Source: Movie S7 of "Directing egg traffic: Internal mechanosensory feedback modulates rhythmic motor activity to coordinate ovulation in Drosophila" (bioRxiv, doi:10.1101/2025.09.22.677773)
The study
The authors examine sensory neurons of the lateral oviducts and neurons of the abdominal nerve cord that make insulin-like peptide 7 (ILP7), some of which are motoneurons to the oviduct, and test their part in moving eggs in adult female Drosophila.

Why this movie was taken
It belongs to the recordings of ILP7 neuron activity outside the body. Ilp7-GAL4 drives the calcium sensor GCaMP6m (brighter when calcium rises). The nerve cord tissue, without the brain, was digested with protease/collagenase; the legend calls the neurons dissociated, though how completely they were separated is not stated. After digestion, ILP7 subtypes are hard to tell apart by position. Single panel, confocal, 300 frames. The signal is in false colour, apparently blue for low through green and yellow to red for high, over what looks like a purple-tinted transmitted-light image; no colour key is given. Frame interval and scale are not given.

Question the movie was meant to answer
How does calcium in ILP7 neurons behave over time after enzymatic digestion of the tissue?

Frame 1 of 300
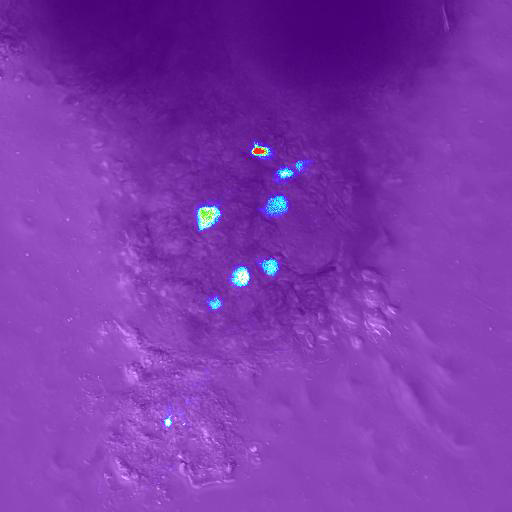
The ILP7 neurons of the female abdominal nerve cord include motoneurons whose axons run to the oviduct, where they can influence the muscle that moves eggs. In the intact animal their firing would reflect synaptic input, modulators and their own membrane currents. Each burst of firing opens voltage-gated calcium channels, so GCaMP6m in the cell body gives a slow readout of spiking. Here the brain is gone, and protease/collagenase has attacked the matrix and contacts that hold the ganglion together. The experiment asks what calcium activity survives: rhythms that persist would favour pacemaking within the neurons, though remaining connections could also drive them.

About eight labelled profiles, mostly rounded somata, lie scattered through a ragged mass of tissue, with a smaller spot in a separate frayed piece. The neurons therefore still sit among other cells, and residual synapses, gap junctions or shared chemical signals cannot be excluded. Their GCaMP signal is uneven: one small profile is strongest, a large tapered soma is intermediate, and most others are lower. The strongest may be caught in a calcium rise, or it may be damaged and calcium-loaded. Sensor expression and focal depth also differ between cells, so only changes over time can separate these.

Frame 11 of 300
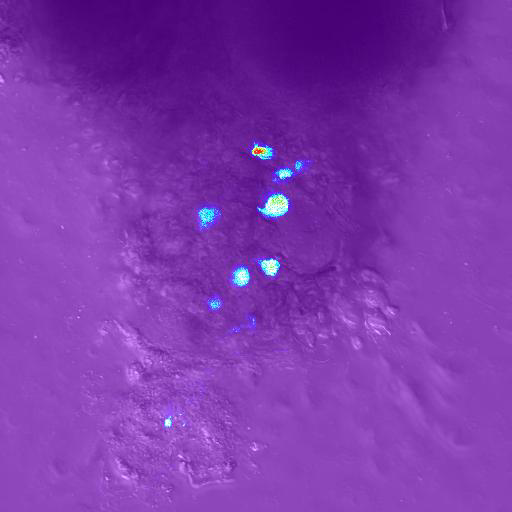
The digested ILP7 neurons still generate calcium transients, and they are not all in the same phase. The large tapered soma dims steadily throughout, so frame 1 probably caught it after a burst, with pumps now clearing calcium as GCaMP releases it. Meanwhile the large round soma across from it brightens only slightly at first, then jumps between frames 9 and 11, and its short neurite stub lights up too. This suggests renewed firing that opens voltage-gated channels, though release from internal stores could contribute. A smaller soma nearer the ragged edge rises more gradually over the second half, and thin, neurite-like processes beyond it become detectable.

Opposite changes in neighbouring cells argue against focus drift or bleaching as the main cause. They also show that no single signal drives all the cells in step, but the two overlapping rises could still reflect coupling or chance. The strongest profile stays high with only slight dimming, so sustained calcium load or high sensor expression now seems likelier than a brief transient.

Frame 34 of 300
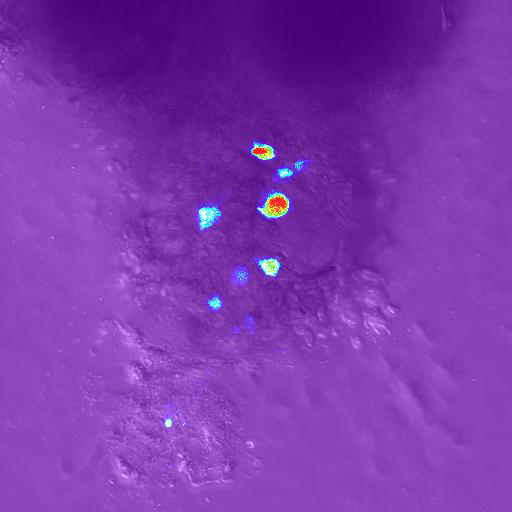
The ILP7 neurons keep producing repeated calcium rises, each cell with its own size and timing. The large round soma makes a small rise around frame 19, relaxes, then climbs steeply from frame 26 to 34, well above its earlier level. Probably a new, stronger burst adds calcium faster than pumps remove it. The tapered soma recovers from its earlier decline and makes two modest rises at about the same times, so the two cells could be coupled or share an input, though two overlaps are too few to exclude chance.

In the pair of mid-sized somata nearer the ragged edge, one holds steady until frame 26 and then dims sharply, as if firing paused, while its adjacent partner stays bright. Calcium is therefore not rising everywhere, as general damage would predict.

The strongest profile also rises late. My earlier preference for a sustained load or high expression now looks too static; its calcium can still change.

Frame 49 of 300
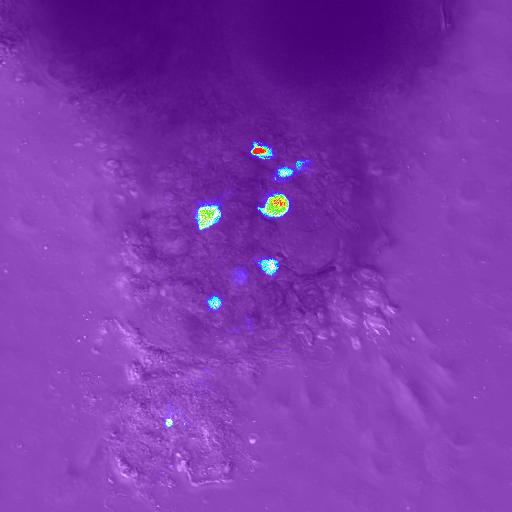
The ILP7 neurons continue to cycle calcium, but the large round and tapered somata now part ways, which weakens the suggestion that they share a drive. The round soma stays high until about frame 37, then declines to a low at frame 44, as expected if its burst ended and pumps caught up. By frame 47 it has partly rebounded, so it can probably start firing again before calcium is fully cleared. The tapered soma gains calcium overall while the round one falls, and is clearly highest at frame 49, when the round soma is already slipping back. Weak or delayed coupling remains possible, but tight synchrony does not fit.

In the mid-sized pair, the partner that had stayed bright dims mostly after frame 44, well after its neighbour, which remains low. Each cell therefore seems to end its active phase on its own schedule. The strongest profile loses signal around a persistently high core, so its late rise was at least partly reversible.

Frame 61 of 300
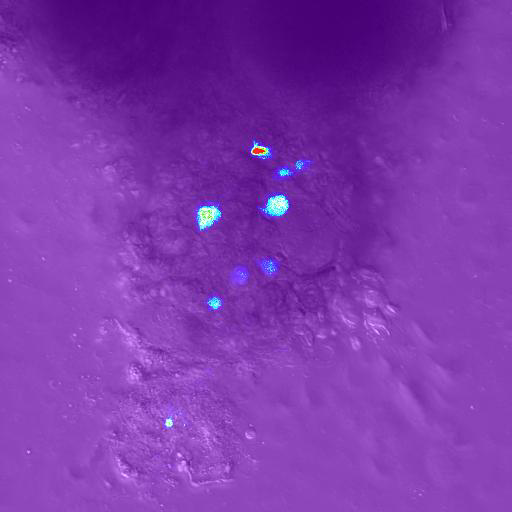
Both large ILP7 somata end an active phase in this interval, the round one slightly before the tapered one. The round soma slips to frame 51, holds a lower shoulder to about frame 55 and then falls steadily to frame 61, and its neurite stub dims too. The tapered soma peaks at frame 51 and again, higher, at frame 56, then also drops. Probably firing slows in each cell and calcium extrusion overtakes entry. The round cell's shoulder overlaps the tapered cell's second peak, so weak or delayed coupling regains some support, although two slow, independent rhythms could also coincide like this. The neurites near the ragged edge light up faintly with that shoulder, at frames 52-54, and are dark by frame 58.

The mid-sized soma that had begun dimming after frame 44 falls gradually almost to its neighbour's level, while that neighbour brightens slightly by the end. The small soma nearer the edge dips to about frame 56 and then recovers, so it too is cycling, and the nearer small neighbour of the strongest profile dims after frame 52. The core of the strongest profile is nearly steady. With one cell rising and another recovering as the rest fall, bleaching or a general focus shift is unlikely to explain the declines.

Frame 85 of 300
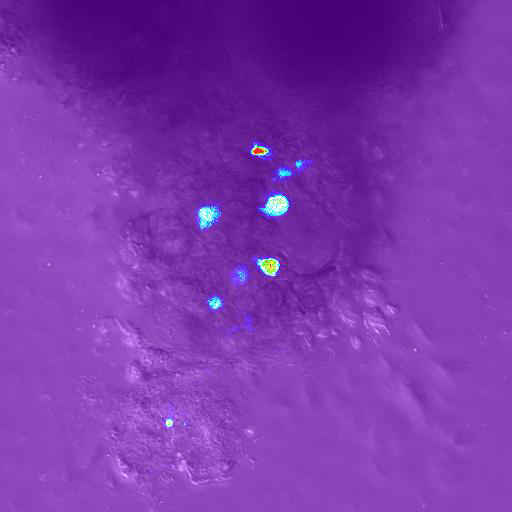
Three ILP7 neurons start to gain calcium within about two frames of each other. The large round soma keeps losing calcium to a low at frame 74. The tapered soma turns up first, at frame 74, and the round soma follows at frame 75 together with one of the mid-sized pair (the cell that dimmed after frame 44), which climbs from near its lowest level to a strong peak by frame 79. A fast rise after a quiet spell probably means a burst opening voltage-gated channels, although store release could add to it. The shared onset suggests coupling or a common input, but one coincidence is weak evidence.

The cells do not stay together. The tapered soma peaks at frame 76 and declines while the other two are still climbing. The round soma dips at frames 81-83 and recovers by frame 85, whereas the mid-sized soma stays high with only a slight sag. Faint branched processes near the ragged edge follow the round cell through these turns: they appear at frames 75-79, fade at frames 81-82 and return at frames 84-85. They may therefore be processes of the round cell, or share its input.

The other mid-sized soma rises modestly by frame 74, before its partner's jump, and fades by frame 85. The strongest profile barely changes.

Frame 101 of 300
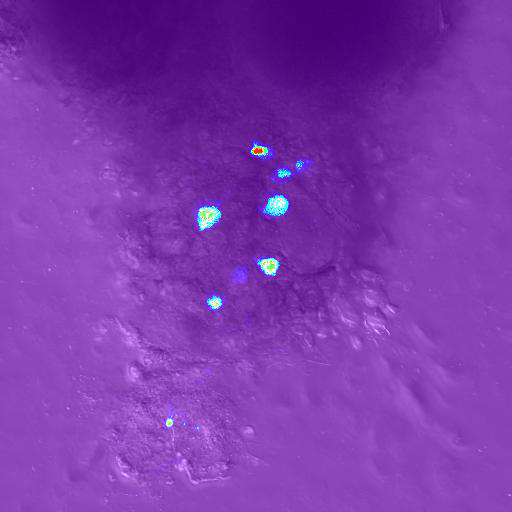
Three ILP7 neurons now peak together, the best evidence so far for a shared drive. The tapered soma climbs rapidly from frame 85, while the round soma and the already active mid-sized soma build further. All three are highest around frame 93 and lower by frame 98. Probably their bursts overlap and end close together, through surviving synapses, gap junctions or a diffusible signal, although independent rhythms could still line up by chance.

The faint mid-sized partner brightens slightly by frame 93 and then fades, and the branched processes near the ragged edge almost disappear by frame 101, so calcium probably falls in the neurites as well.

The link is loose. The smaller soma rises more slowly, peaking around frames 96-98, and by frame 101 the tapered soma recovers slightly while the round one keeps falling. The strongest profile and its two small neighbours stay nearly steady, so a general focus or illumination change is unlikely to explain the common peak.

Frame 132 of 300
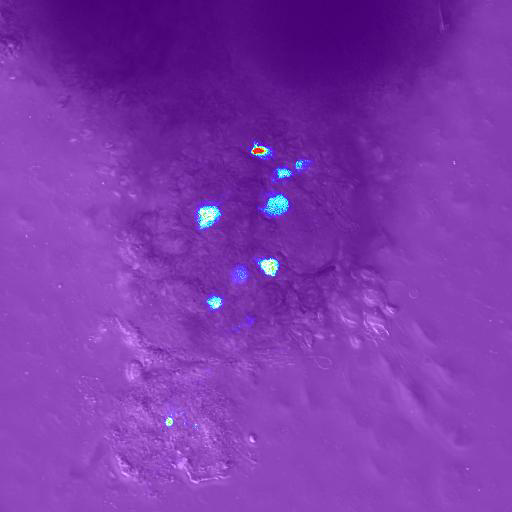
Three ILP7 neurons turn up together early in this interval while a fourth runs down. The round soma, dimming since frame 93, jumps between frames 110 and 113 with its neurite stub lit. The tapered soma climbs to its highest level here over the same frames, and the small soma steps up at frames 110-111. Probably bursts begin in all three within a few frames, through a shared input or by chance. The active mid-sized soma takes no part: it holds to frame 106, then loses calcium to a low at frame 117.

The group then breaks up, so any shared drive is loose or intermittent. The round soma declines smoothly from frame 113 to a low at frame 130, as expected when extrusion continues with little new entry. Meanwhile the mid-sized cell jumps back between frames 119 and 122 and peaks near frame 129, the tapered soma dips at frame 122 and recovers by frame 126, and the small soma holds its plateau to frame 123 before fading. Alternating or inhibitory coupling could produce the opposition of round and mid-sized cells, but so could independent pacing.

The neurites near the ragged edge light up at frames 111-112 with the round soma's jump, fade within a few frames, ignore the mid-sized cell's recovery and return at frame 132, just as the round soma restarts. This favours the round cell as their source, although no connection can be traced. The strongest profile stays nearly steady.

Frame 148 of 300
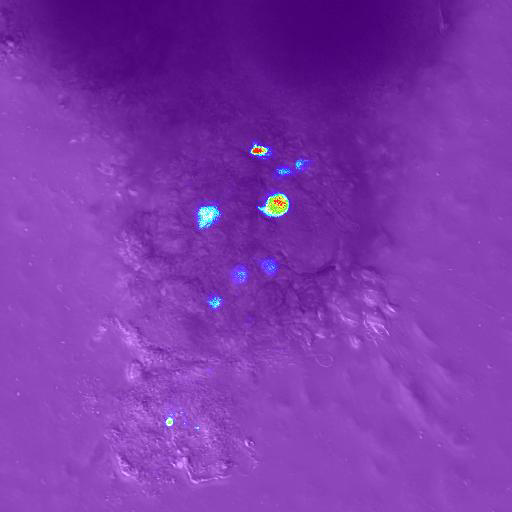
The large round soma fires up again as two of its neighbours quieten, so these ILP7 neurons continue to trade active phases. Its calcium climbs fast from frame 132 to 140, filling the neurite stub, stays high to frame 145 and is clearly falling by frame 148. The display may be near its ceiling, hiding detail at the peak. A strong burst probably outpaced calcium extrusion until firing slackened. Meanwhile the active mid-sized soma loses calcium steadily to a low, and the tapered soma declines to frame 141, then recovers by frame 147 as the round one falls.

This opposition could come from alternating coupling, but the two large cells had risen together at frame 111, so independent rhythms of different length fit at least as well. The faint mid-sized partner instead rises with the round soma, peaks near frame 140 and fades by frame 148, showing that it can still produce a clear transient. The neurites near the ragged edge stay lit while the round soma is rising or high, to frame 145, then almost vanish as it falls, which again ties them to that cell.

The strongest profile stays nearly steady, while its nearer small neighbour dims gradually.

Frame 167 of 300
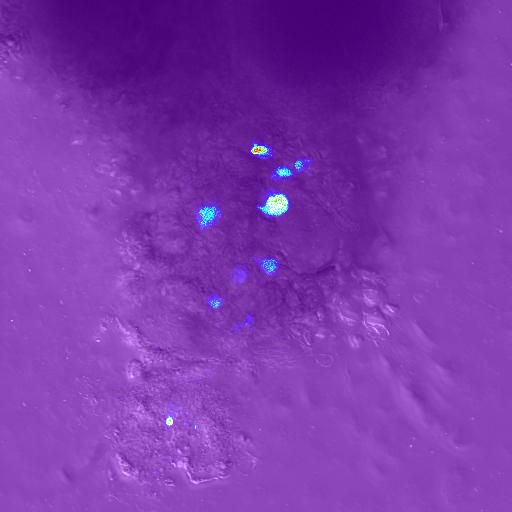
Several ILP7 neurons run down together and then restart one after another. The round soma loses calcium steadily from frame 148 to a low at frame 163. The tapered soma is lowest at frames 159-161 and the small soma at frames 161-164, so the alternation of round and tapered cells I noted at frame 148 is not a fixed rule. Recovery is staggered: the active mid-sized soma begins to rise by frame 160 and shows its neurite stub, the tapered soma brightens briefly at frames 162-163, and the round soma climbs from frame 164 to 167, when the small soma also recovers.

Probably calcium is extruded during a lull in firing, then new bursts bring it back in. A staggered restart could mean excitation passing through surviving contacts, but also independent pacemakers emerging from their pauses. The neurites near the ragged edge stay dark until frame 164 and then light up with the round soma, ignoring the earlier restarts of the other cells.

The faint mid-sized partner keeps fading, so it does not join this restart. The core of the strongest profile also dims in this interval, whereas its nearer small neighbour gains calcium while the large somata decline, which argues against a general loss of focus.

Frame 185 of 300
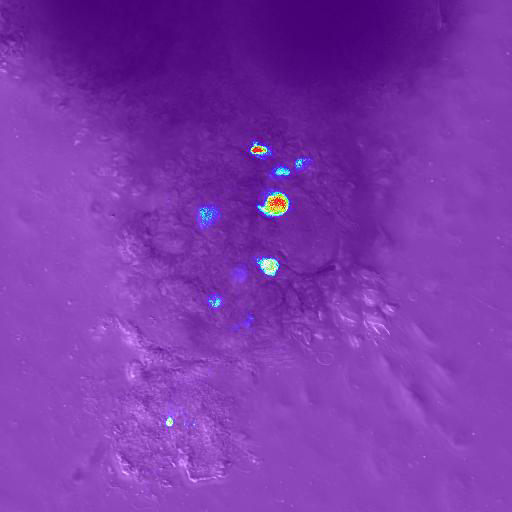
The large round soma and the active mid-sized soma both enter a strong active phase, the round one slightly ahead. Both sag after frame 170. The round soma turns up at frame 175 and brightens sharply to frame 179, and its core stays near the top of the display to frame 185. The mid-sized cell stays low until frame 177, then jumps from frame 178 and climbs to frame 182 with its neurite stub lit. Calcium was already partly raised in both, so firing probably intensified rather than restarted from rest. A second joint rise, after frames 74-79, makes coupling between these two more plausible, with the round cell leading here, but their opposition near frame 127 shows that it cannot be binding.

The neurites near the ragged edge nearly vanish by frame 173 and return at frame 175, at the moment the round soma turns up and before the mid-sized cell moves, so they again go with the round cell.

The tapered soma loses calcium from about frame 170 and stays low, so its recovery at frame 163 was brief and the drive does not recruit every cell. The small soma peaks modestly at frame 179, then fades. The faint mid-sized partner stays low, and the strongest profile's core regains brightness.

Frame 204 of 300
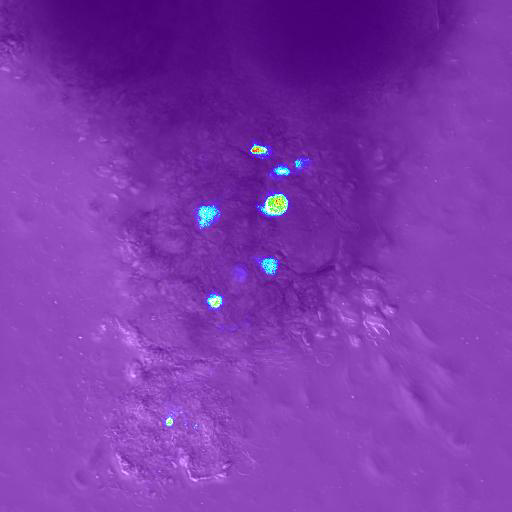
Calcium surges in the round ILP7 soma and jumps in the tapered one, with the mid-sized cell joining weakly. The tapered soma, low until frame 193, brightens abruptly to frame 197 just as the round soma surges to fill its core at the display's ceiling, at frames 194-196. The active mid-sized soma, which had declined slightly since frame 185, makes a small rise at the same time, peaking at frame 196. Probably all three gained extra firing, and this overlap adds some support for coupling or a common input.

Their endings overlap too, but unequally: the round soma falls sharply between frames 198 and 201 and keeps falling, the mid-sized soma drops to frame 203, and the tapered soma loses about half its rise by frame 202 and then makes a small second one. The small soma follows a different course, gaining calcium steadily from frame 185 and staying high from about frame 192 to the end. It could have entered sustained firing, or its extrusion may be failing.

The neurites near the ragged edge brighten from frame 188, are strongest at frames 190-195 while the round soma climbs, and fade from frame 196 with it. They do not follow the nearby small soma, which stays high. The strongest profile's core weakens late.

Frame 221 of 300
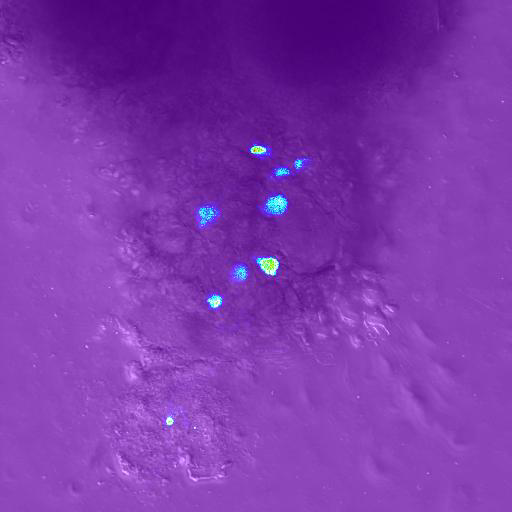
The active mid-sized ILP7 soma takes over as the large round one winds down, so the active phase shifts between cells again. The mid-sized soma gains calcium from frame 204, climbs to about frame 213 and then holds a plateau to frame 221 with its neurite stub lit, probably because sustained firing balances entry against extrusion. The round soma's run-down is interrupted by a rebound to a peak at frame 208, after which it loses calcium steadily as pumps presumably outpace weakening entry.

The neurites near the ragged edge light up briefly at frames 206-208, exactly during the round cell's rebound, and then stay dim throughout the mid-sized cell's plateau. Their calcium therefore goes with the round cell's upstrokes rather than with the mid-sized cell, and falls back sooner than the soma's, as thin processes with much membrane for their volume would allow.

The faint mid-sized partner rises clearly only by frame 218, during its neighbour's plateau; at frame 140 it had risen with the round soma instead. Such changing partners favour loose coupling or independent rhythms. The tapered soma recovers briefly at frames 214-215, then fades. The strongest profile's core dims further, while the small soma stays high.

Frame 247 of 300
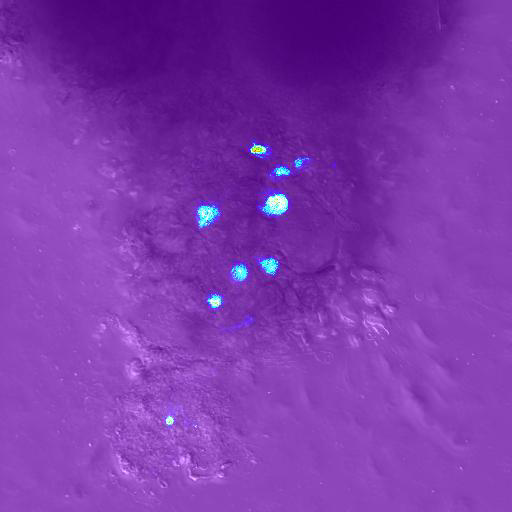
The ILP7 neurons hand activity on again: the mid-sized soma's long active phase ends as its faint partner, then the tapered cell, then the round one take over. The mid-sized soma holds its plateau to about frame 233, then loses calcium, mostly between frames 234 and 238. The faint partner, which had fallen back by frame 225, rises from frame 232 to 237 as its neighbour falls and keeps most of that gain. The tapered soma makes a small rise at frame 233 and surges to a brief peak at frame 238. The round soma runs down to a low at frames 235-236, moves little until frame 241, then accelerates to frame 247. Probably its extrusion phase gave way to a fresh burst.

The branched neurites near the ragged edge are dark while the round soma declines and return at frames 245-247 with its rise, ignoring the surges of the tapered cell and the faint partner. Only a thin strand beside them stays faintly visible throughout. They probably belong to the round cell or share its drive, but no connection can be traced. The small soma stays high and nearly steady, so these opposed changes are specific to individual cells.

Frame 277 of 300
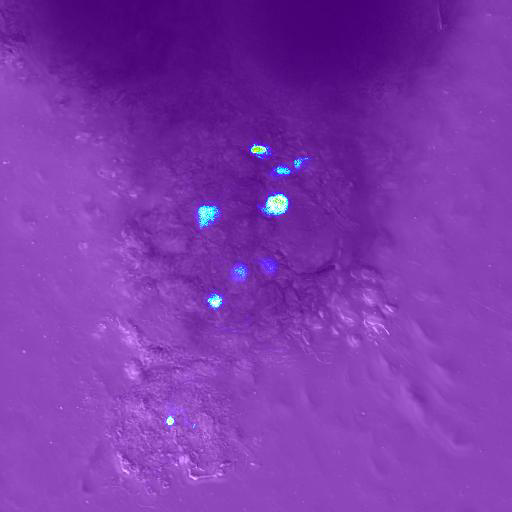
The two large ILP7 somata rise and fall together twice in quick succession, so loose coupling or a shared input between them regains support. Both are high around frames 250-252 and lower by frame 257. The round soma then recovers first, from frame 259 to 262, while the tapered one runs on to its low at frame 264. By frame 267 the tapered soma has jumped and the round soma reaches its strongest peak here, with its neurite stub lit; the tapered soma peaks a little later, at frame 271. Both are lower by frame 277. Probably renewed bursts reload calcium before extrusion is complete; the round cell's lead could mean excitation spreading, or two rhythms briefly aligned.

The neurites near the ragged edge are lit to frame 250, while the round soma is still rising, fade as it turns down at frame 252, and return at frames 261-267 with its second rise. Their calcium peaks during the soma's upstroke and clears sooner, as expected of thin processes filled by the same bursts.

The mid-sized soma nearer the small one recovers slightly at frame 267, then drops sharply by frame 277, whereas its partner runs down early and stays low. The nearer small neighbour of the strongest profile makes a brief transient at frames 270-273. The small soma stays high, so these lulls are cell-specific.

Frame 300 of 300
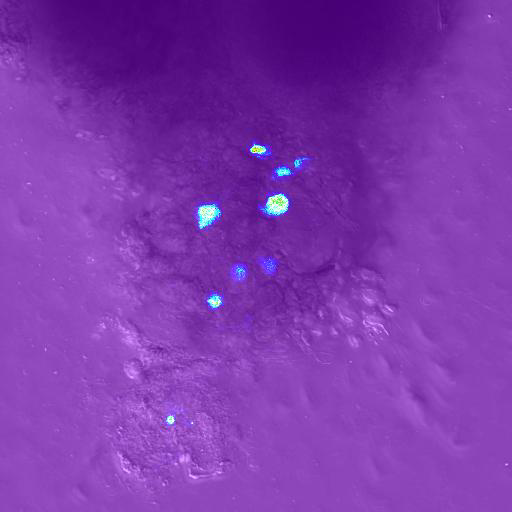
The ILP7 neurons are still cycling calcium as the recording ends, and the two large somata part company before rising together once more. The round soma's core surges between frames 279 and 281, stays high to about frame 290, then loses calcium to frame 297. Meanwhile the tapered soma runs down, so the paired rises I noted at frame 277 were not a lasting lock. At frame 298 it jumps abruptly from its low, and in the same frame the round soma turns up and the nearer small neighbour of the strongest profile brightens. Another common onset is possible, but the mid-sized pair and the small soma do not join it.

The mid-sized pair fires in sequence: the cell farther from the small soma rises from frame 285 to a peak at 289, its partner from frame 289 to 294, and they fall back in the same order. Excitation could pass between them, or two pacemakers could simply fall close together. The neurites near the ragged edge brighten with both round-soma rises, at frames 279-281 and 297-298.

Fast rises, slower declines and shifting partners persist without the brain, which fits intrinsic bursting with weak coupling or none. But the somata remain embedded in tissue, so proving pacemaking would need synaptic block or fully isolated cells.

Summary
ILP7 neurons probably fire bursts that open voltage-gated calcium channels, and pumps then clear the calcium; GCaMP6m in each soma reports this slowly. After digestion and without the brain, most labelled neurons kept cycling through 300 frames, with fast rises and slower declines. The large round soma made about 20 rises of varied size, with strong peaks near frames 34, 144 and 195 and lows at frames 74, 130, 163 and 235. The tapered soma cycled at other times, running down by frame 297 and jumping at frame 298. One mid-sized soma alternated long active phases (about frames 77-106 and 207-233) with lulls; its partner, bright at frame 1, was mostly faint but still made transients. The small soma cycled until about frame 190, then stayed high and flat. The strongest profile rose at frames 27-33 and later weakened. Somata sometimes rose together (frames 93, 111, 298) and sometimes opposed each other (frame 127). Independent or at most loosely coupled bursting fits this; damage raising calcium in all cells does not.

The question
Largely answered descriptively. Calcium in ILP7 neurons keeps rising and falling after digestion, with irregular timing that differs between cells. Opposite changes in neighbours, no meaningful drift and steady transmitted light argue against focus or bleaching as the main cause. No pair of somata was convincingly more correlated than the same traces shifted in time; the round and active mid-sized cells came closest. The movie does not show that the rhythm is intrinsic, because the somata remain in tissue and could share synapses, gap junctions or diffusible signals. Without a frame interval, rates cannot be given. In the paper's recordings of apparently intact nerve cords (Movies S5 and S6), single cells show deeper, more regular cycles for at least part of the recording, but display scaling and perhaps frame rate differ, so an effect of digestion cannot be concluded.

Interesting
1. The branched neurites near the ragged edge light up with the round soma's rises: 16 of 21 detected rises had a neurite rise within two frames, against about 6 expected by chance. They fade sooner than the soma, and a thin process beside the tapered soma likewise follows that cell's rises. They are probably the round cell's own processes, or driven by the same input; the timing is well supported, the anatomy is not. Photoactivation or single-cell labelling could trace them, and tetrodotoxin would test whether spikes are needed.

2. The round and active mid-sized somata rise close together at frames 75-79 and 175-182, but oppose each other at frame 127. Intermittent coupling is possible; confidence is low, since the movie-wide link is near chance. Block gap junctions and synapses, or stimulate one cell while recording the other.

3. The small soma stops cycling after about frame 190 and stays high while its neighbours continue. This could be sustained firing or failing calcium extrusion; either is tentative. A voltage indicator or patch recording, with a viability dye, would separate them.

